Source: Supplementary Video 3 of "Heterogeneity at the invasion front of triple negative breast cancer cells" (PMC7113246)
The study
The authors culture triple negative breast cancer cell lines and patient-derived xenograft cells as a mass in a channel running through collagen gel, follow them for days to weeks, and compare cells that leave the mass with cells that stay in it.

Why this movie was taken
It is part of the basic description of how each cell line behaves in the device. The supplement lists it as BT549, untreated; the frame count fits that list, although the main text also cites this video beside a statement on HCC1937. About 100,000 cells were injected into one channel, which was then sealed; medium was perfused through a second, adjacent channel. Phase images, no fluorescent marker; single panel, with the cell-filled channel running vertically and collagen gel on both sides. 19 frames, unevenly spaced: days 0-4, 7-18, 20 and 21. No scale bar or clock is printed.

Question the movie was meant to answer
How do the cells in the channel arrange themselves over time, and do any enter the surrounding collagen, when, how far, and singly or in groups?

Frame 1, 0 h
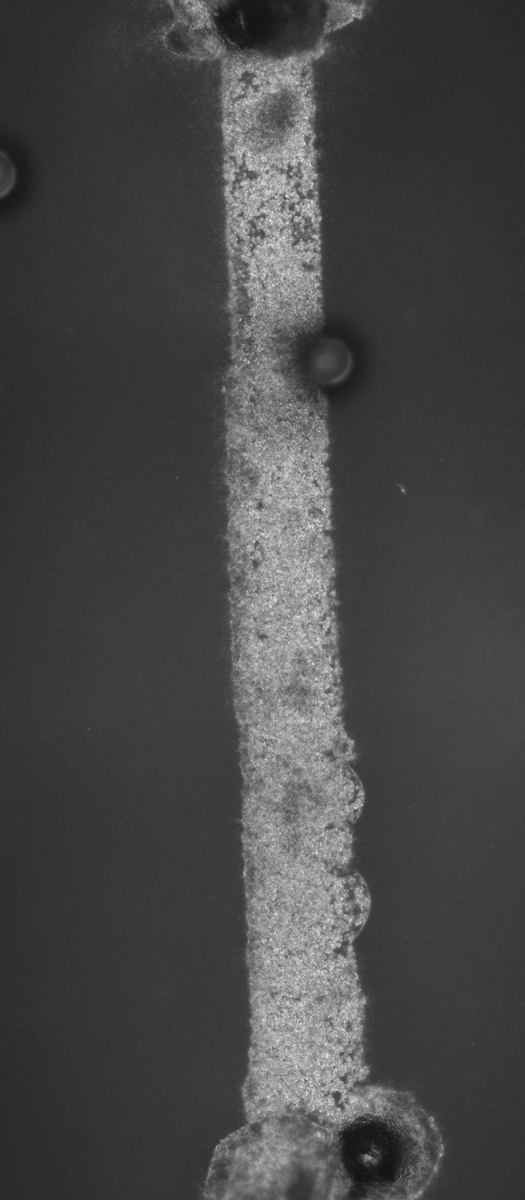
The tumour cells, listed as BT549, have just been packed into a sealed channel through collagen gel and have not yet organised themselves. They lie as a crowd of small, rounded, refractile cells, the shape of cells freshly detached into suspension, and dark cell-free gaps remain, especially toward one end and along one wall. Such gaps suggest the cells are settled against one another rather than joined into a cohesive tissue.

The surrounding collagen appears empty of cells. A small elongated speck lies in it most of a channel width from the wall; with no time for a cell to have travelled there, it is probably debris or a flaw in the gel. The two rounded bulges along one wall are probably pockets in the moulded gel that the cells filled on injection: each has a smooth, arc-like rim and loosely scattered cells inside, and at time zero they cannot be invasion.

Oxygen and nutrients must reach the mass largely by diffusion through the gel from the perfused neighbouring channel. In other work BT549 is a mesenchymal-like line with a partly methylated E-cadherin promoter and little or no E-cadherin protein [PMC2361216], and it can make matrix-cutting MMP9 through an N-cadherin/beta-catenin pathway [PMC8185021]. The experiment asks whether these cells adhere and compact, proliferate, or die, and whether any cross the wall into the collagen, singly or in groups. The straight wall and clear gel are the baseline for that.

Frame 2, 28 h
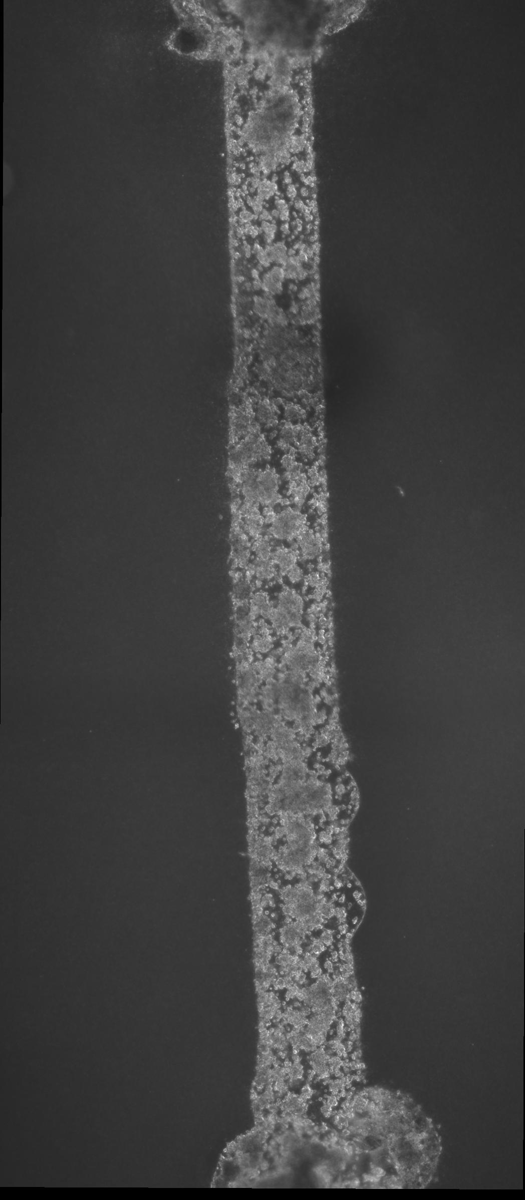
The tumour cells have begun sorting themselves into clumps: within about a day the near-continuous crowd has broken into rounded, multicellular aggregates, the larger ones mostly along the channel's midline, separated by cell-free gaps and some single rounded cells. Cells are probably sticking to their neighbours and pulling together through actomyosin tension. For a line known elsewhere to have little E-cadherin, N-cadherin or integrin-matrix bridges are plausible links. Some gaps could also reflect cells dying or being lost, which phase contrast alone cannot settle.

The channel narrows slightly, by about 6-8%, as both walls move inward and the collagen beside them shifts toward the cells. Cells pulling on the walls or the gel relaxing after injection could do this. The HCC1937 and MDA-MB-231 channels in the same paper narrow by roughly a third or more in their first day, so any pull by these cells on the collagen is weak, perhaps because they bind one another instead.

The wall pockets are emptier but keep their smooth rims, supporting the view that they are moulded gel rather than invasion. A short spike crosses the wall opposite the pockets, though a similar one was there at 0 h, and a few bright specks lie just outside it; these may be cells probing the collagen, but no established invasion is visible.

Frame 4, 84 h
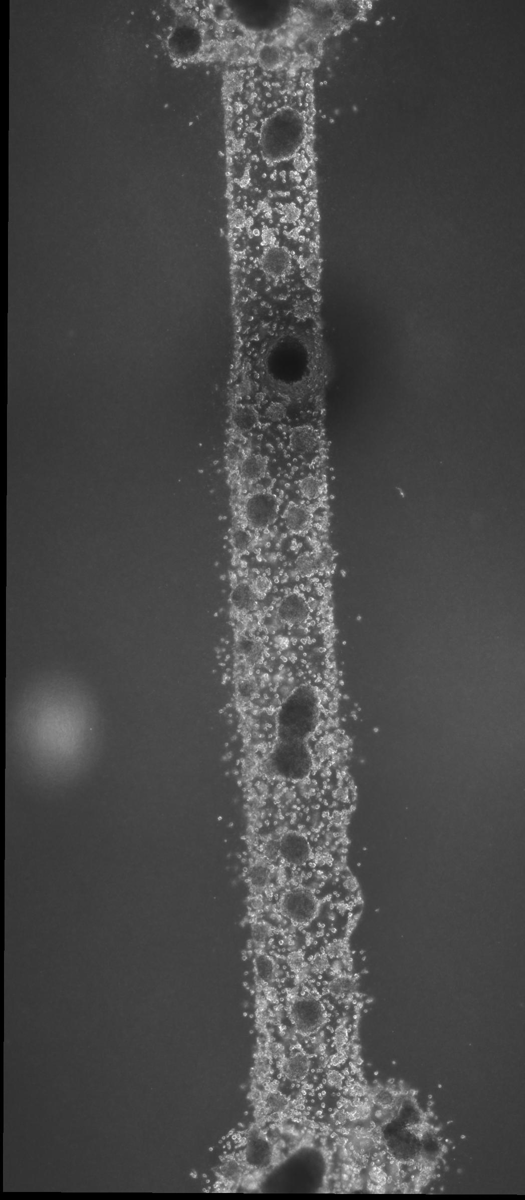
The tumour cells have split into two populations: cells bound into compact spheroids, and single cells that stay loose, some of which now enter the collagen. The ragged clumps rounded up into dense, smooth-edged spheroids mostly by 56 h, then tightened further. Two neighbours along the midline, already bridged by a neck of cells at 56 h, have drawn together and appear to be fusing. Such rounding and merging fits cell-cell adhesion and cortical actomyosin tension minimising free surface. The spheroids' darkness probably reflects thick, tightly packed tissue; a hypoxic or dying core is possible but not shown.

By 56 h individual cells lay beyond both walls, and by 84 h more had joined them, mostly within about a third of a channel width. The specks at 28 h were therefore probably the first invaders. They are separated, rounded bodies, not strands, so invasion is single-cell, and the gaps inside the channel argue against crowding pushing them out. Whether they squeeze through pores or cut the collagen cannot be resolved here. After its small first-day narrowing the channel keeps its width, so there is no sign of progressive gel contraction.

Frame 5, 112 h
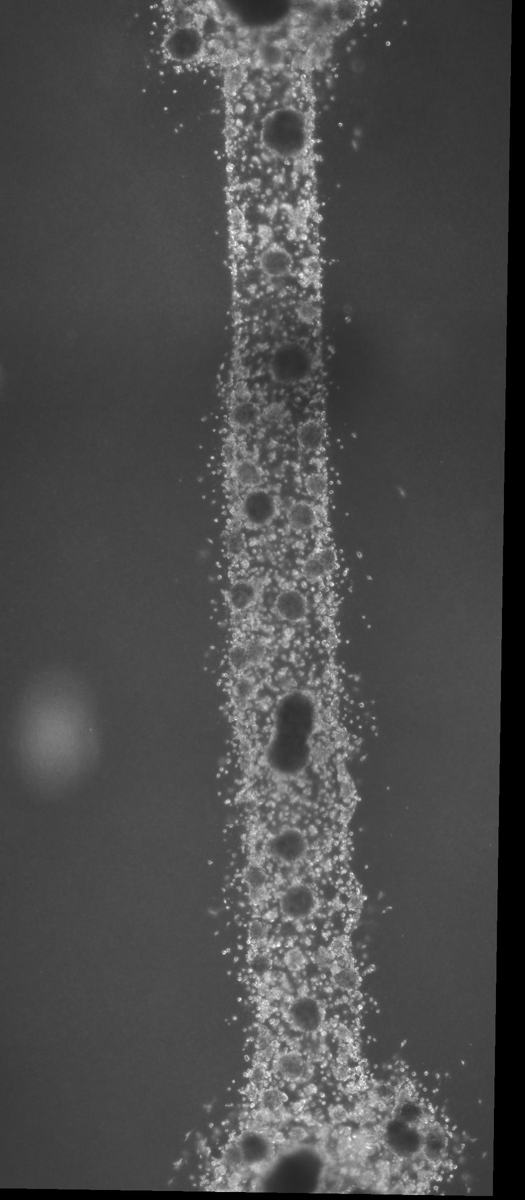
The spheroids keep behaving like cohesive, slowly flowing tissue, while loose cells beside them continue to leave for the collagen. The two joined midline spheroids now share a broader, smoother waist, so fusion is confirmed, and the oval one near the far end has become nearly round. Both changes fit adhesion and cortical tension reducing surface area. The waist persists, so cell rearrangement inside is slow. Their darker look may partly reflect focus.

Many more cells lie beyond both walls, roughly two to three times as many as at 84 h, especially alongside the fused pair and around the widened channel end. Most remain within about half a channel width, still separate, and a few now look elongated or spiky, which suggests protrusions gripping collagen. Invaders probably come from loose cells at the wall, since the midline spheroids keep smooth edges and send out no strands.

The pocket rims keep their arc, now lined with cells, even though single cells lie just outside them, so cells cross the gel face without breaking it down. The straight, little-invaded stretch of channel also keeps its width, so invasion proceeds without visible bulk remodelling of the gel.

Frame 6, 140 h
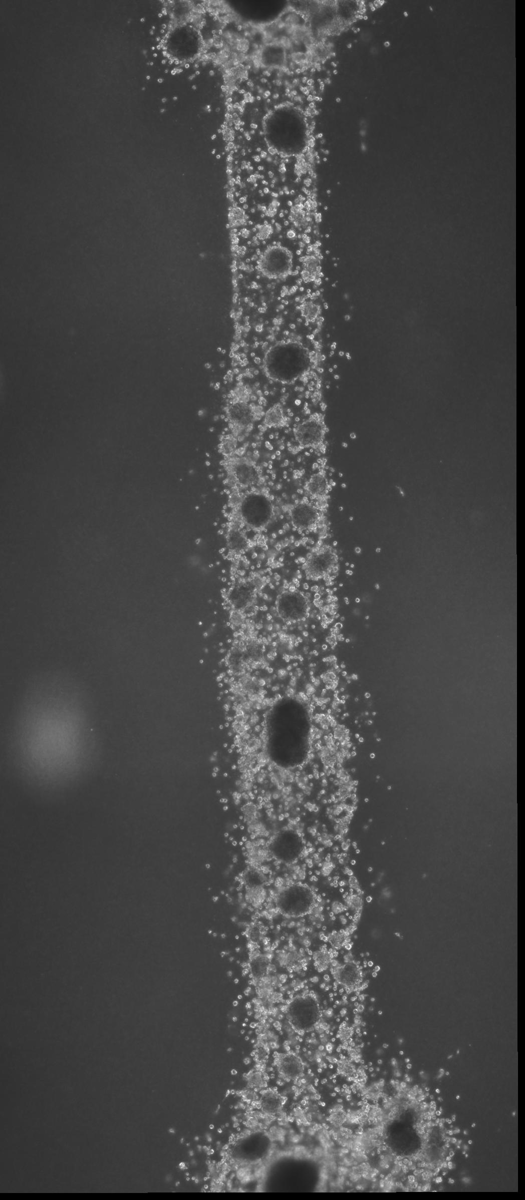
The spheroids are completing fusion while invasion stays shallow. The midline pair has lost nearly all of its waist and shortened into one smooth capsule, as expected if adhesion and cortical tension drive cells to rearrange like a viscous fluid. A touching pair in the side bulge of the channel end is also merging into one two-lobed body, with a third, looser clump beside it. By the listed schedule this step probably spans days 4 to 7, so rounding takes days.

Single cells still dot the collagen beyond both walls, and more have come out on the side of the bulge, but the front has hardly advanced: most lie within about half a channel width. Many are round with crisp rims, and only a few, mainly farther out, are elongated. The round ones may be weakly adherent, between moves or dying; the elongated ones are better candidates for active, protrusive migration. No strands leave the spheroids.

The pocket rims remain smooth, cell-lined arcs, so the gel face still holds its shape there.

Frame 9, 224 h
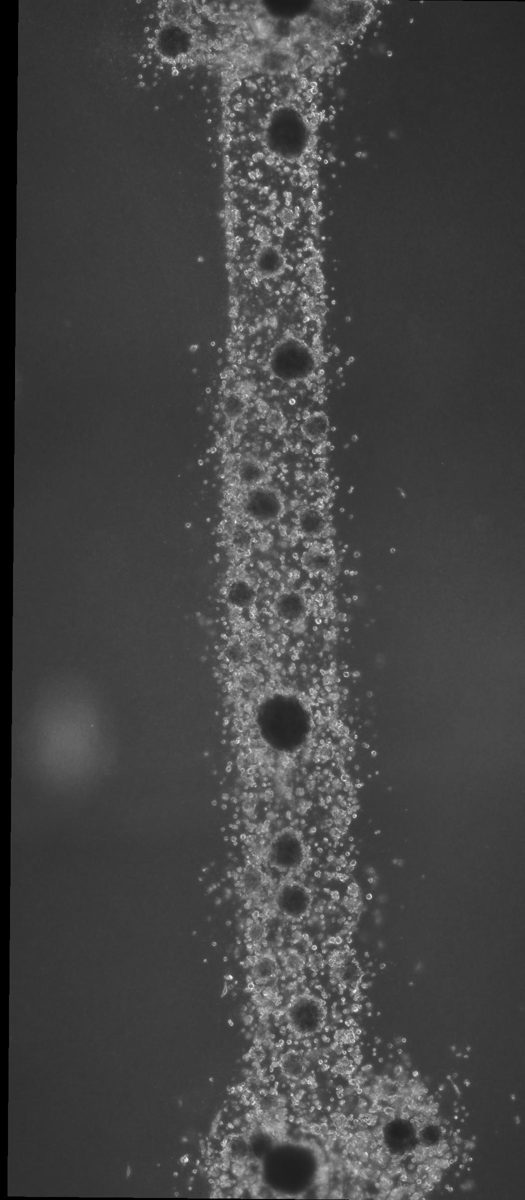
The tumour spheroids finish two slow fusions while small clumps keep consolidating, and invasion stays shallow. The midline capsule widens as it shortens, becoming nearly round: its length-to-width ratio falls from about 1.6 to 1.1 while its outline area stays the same, so it is relaxing its shape with little sign of net growth. By the listed schedule this probably took three days, a pace consistent with cells exchanging neighbours under cortical tension and adhesion. In the side bulge, the two-lobed body loses its smaller lobe and rounds into one spheroid, while the loose clump beside it tightens into a small separate one. Several loose clumps along the walls likewise tighten into dark, round-edged spheroids.

Single cells still lie mostly within half a channel width of the wall, without strands or a clear advance. An elongated body farther out is the fixed speck present since 0 h, so it is not a migrating cell. Loose cells persist without filling the channel, so any proliferation is modest or offset by death, departure or recruitment into spheroids.

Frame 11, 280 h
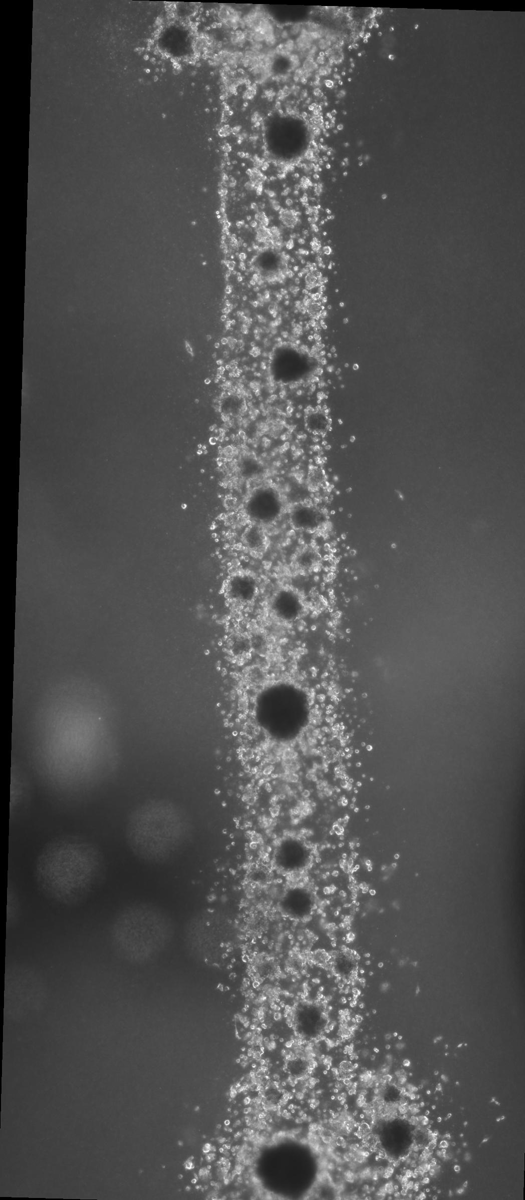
The tumour spheroids are now growing mainly by capturing smaller neighbours. At the widened channel end, the small dark clumps beside the largest spheroid stay attached at first, then are no longer separate, probably absorbed into its slightly larger, smooth outline. In the side bulge, the small third spheroid first joins its larger neighbour, and by 280 h only a paler knob of it remains at the side, so most has probably been taken in.

One midline spheroid, round until the second half of the interval, now has a point toward the wall. This is probably a loose clump being taken in, though cells pulling outward could look similar. The former capsule is round without clear enlargement, arguing against rapid net growth.

Invasion remains mostly shallow and single-cell. Beyond the wall beside the large upper spheroid, however, a small group of separate cells has gathered where only a few lay before, a first sign of a favoured exit. The nearby, little-invaded stretch of channel has widened by almost a tenth, so loose cells may be slowly opening the wall or advancing together just inside it. On the other side, one formerly compact cell has become a spindle, consistent with gripping collagen. The blurred discs over the gel are probably out-of-focus droplets, not colonies.

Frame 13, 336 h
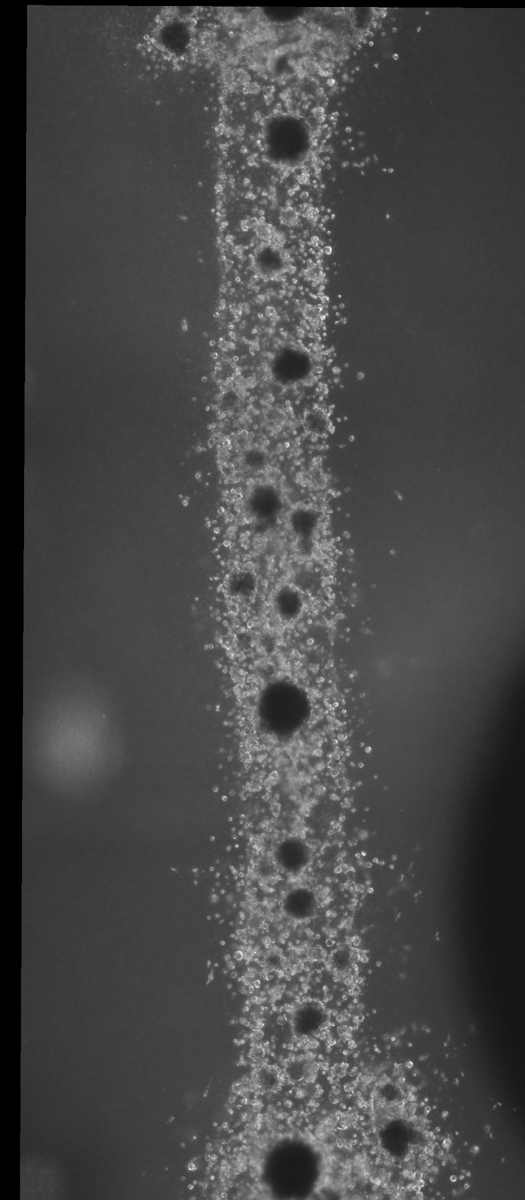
Tumour cells at the channel wall have become more actively invasive in a few places, while the spheroids only tidy their shapes. Beside the two close midline spheroids, a sparse file of small cells appears in the collagen within about the first day, and its spindle-shaped tip cell then moves on, from just over half to about two-thirds of a channel width out. On the other wall, beside the large upper spheroid, the small group seen at 280 h also draws out into a loose file, its tip cells at about two-thirds of the width. The gaps between cells argue against cohesive strands; followers may be using a track opened or aligned by a leader, but no track is visible. More separate cells, some elongated, also lie outside the side bulge.

The spindle noted at 280 h, if it is the same cell, shifts along the wall and becomes more compact, so elongation can be a reversible phase of movement.

The pointed spheroid loses its point, favouring clump absorption over outward pulling. A smaller neighbour gains a tail, probably another clump joining. The largest spheroids barely change, so net growth remains slight.

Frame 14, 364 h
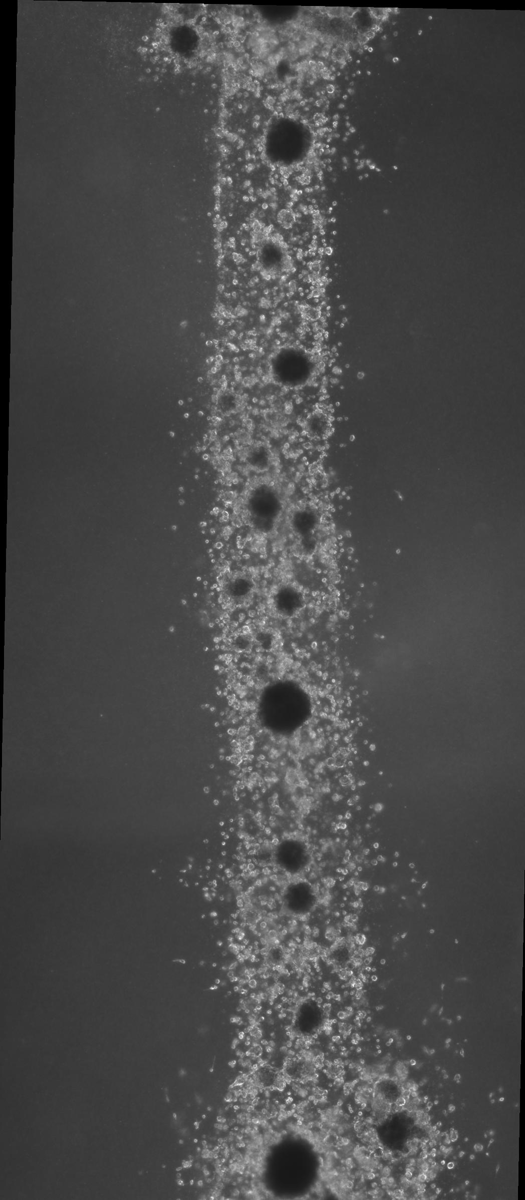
The tumour cells beyond the wall keep moving as individuals, and local invasion now reaches deeper. Beside the two close midline spheroids, the file I described at 336 h has loosened into scattered cells: its leading cell has moved on to just over four-fifths of a channel width, and several others have followed to beyond half. They sit farther apart, so they are not holding one another as a strand. On the opposite side, the collagen between these spheroids and the side bulge, where invaders were already scattered, holds more of them, some elongated. They lie from two-thirds to about nine-tenths of a channel width from the straight wall, the deepest just above the bulge. They probably came from the bulge or nearby wall, gripping collagen as they went, but their paths cannot be traced. Most other invaders remain nearer the wall.

The two midline spheroids stay separate, their spacing unchanged apart from shifts of a few percent, so nothing here shows them being drawn together. The smaller spheroid's tail persists, so absorption there is slow, and the largest spheroids still show no clear growth.

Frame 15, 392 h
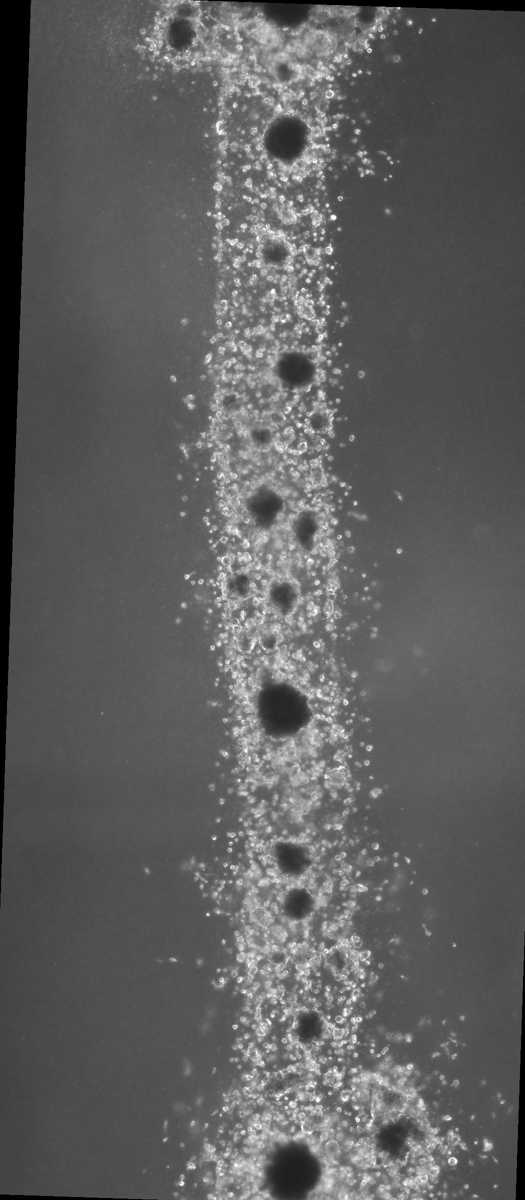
The mid-sized spheroids lose some of their smooth outline over this interval, while the group of invaders beside the upper spheroid keeps growing. Several spheroids along the midline, and the one in the side bulge, now have lobed or ragged edges, whereas the largest change little. Their surfaces are probably exchanging cells with the loose population, either through small clumps joining or outer cells loosening or dying. A shift in focus could add to the effect, so I would not call it break-up. The tailed spheroid has mostly drawn its tail into one elongated body, supporting slow absorption. The two close midline spheroids remain apart at their usual spacing.

Beside the large upper spheroid, the file of invaders broadens into a loose patch: more separate cells lie beyond half a channel width than before, the farthest at about three-quarters. A cell farther along the wall has not moved, and the neighbouring stretch of wall stays straight and nearly uninvaded, so escape is patchy. Elsewhere, single cells beyond the wall mostly keep their distance.

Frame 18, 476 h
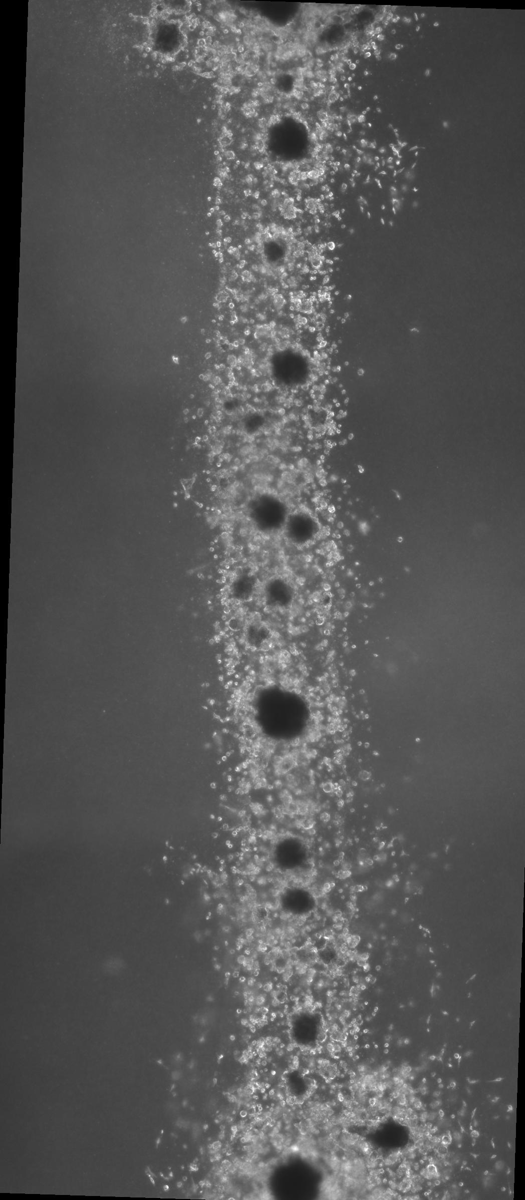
Invasion becomes concentrated in one strong breach: tumour cells stream through the wall beside the large upper midline spheroid, while the opposite wall remains nearly uninvaded. The breach grew from the small group and file already lying there between 252 and 336 h. The patch gains cells at every step, more than doubling over this interval, and now holds a loose crowd reaching nearly a full channel width, many of them spindle-shaped and none joined in a strand. Continued exit through a locally softened or opened gel is probable, but division within the collagen could contribute. By the listed schedule the last step probably spans two days, so a sudden acceleration cannot be claimed. More elongated cells also lie outside the side bulge, about as deep.

Elsewhere, individual cells along the wall form long or branched shapes that change between frames without a net advance, suggesting transient probing.

The tailed midline spheroid rounds up and comes into contact with its larger neighbour, perhaps beginning fusion. The bulge spheroid stretches into a bent, two-lobed body, then shortens again, now with a tail toward the channel; another clump was probably taken in. Several outlines smooth again, so the raggedness at 392 h was temporary or partly focus.

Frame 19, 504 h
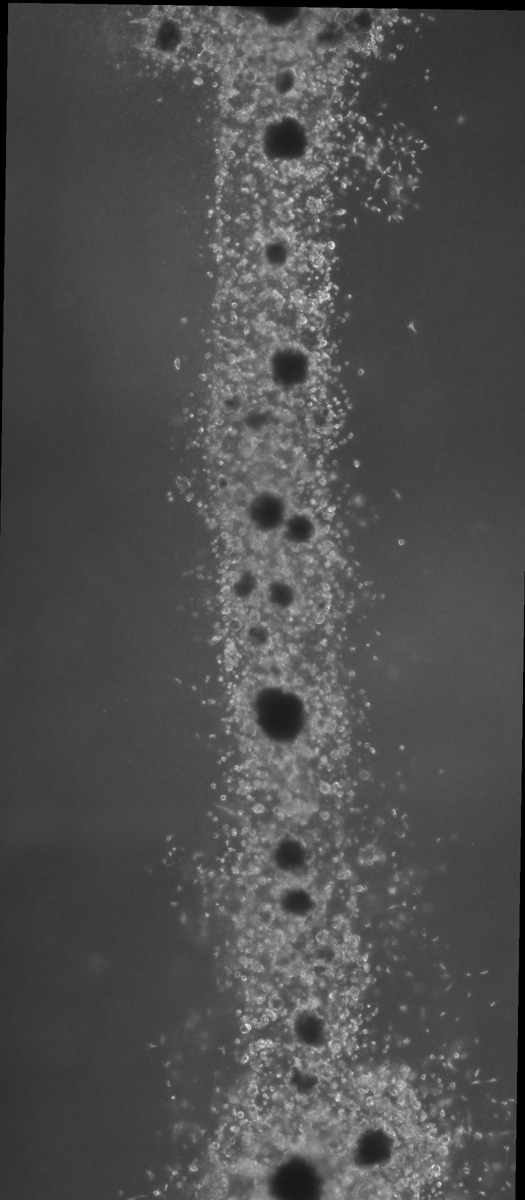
The tumour cells end the series still split between cohesive spheroids and solitary invaders. In the side bulge, the spheroid has lost its tail, rounded up and shifted toward the channel, the side the tail pointed to. Contraction along that attachment probably reeled it in, though absorption of a clump could look similar. The touching midline pair keeps a deep notch, so adhesion there has not yet become fusion.

The breach beside the upper spheroid holds its crowd of separate cells, a mix of spindles and rounded bodies as before. Few new cells appear, but those present spread slightly outward, the farthest lying about a channel width out. Above the side bulge, a few spindle cells lie equally deep, no farther than at 476 h. A day therefore brings dispersal more than fresh escape.

Across the channel, a compact cell in the gel has lengthened almost in place, while the long, branched shapes farther along have given way to rounded bodies. Both support reversible probing over steady advance. The wall there remains largely intact, so local conditions, perhaps gel structure, probably govern escape.

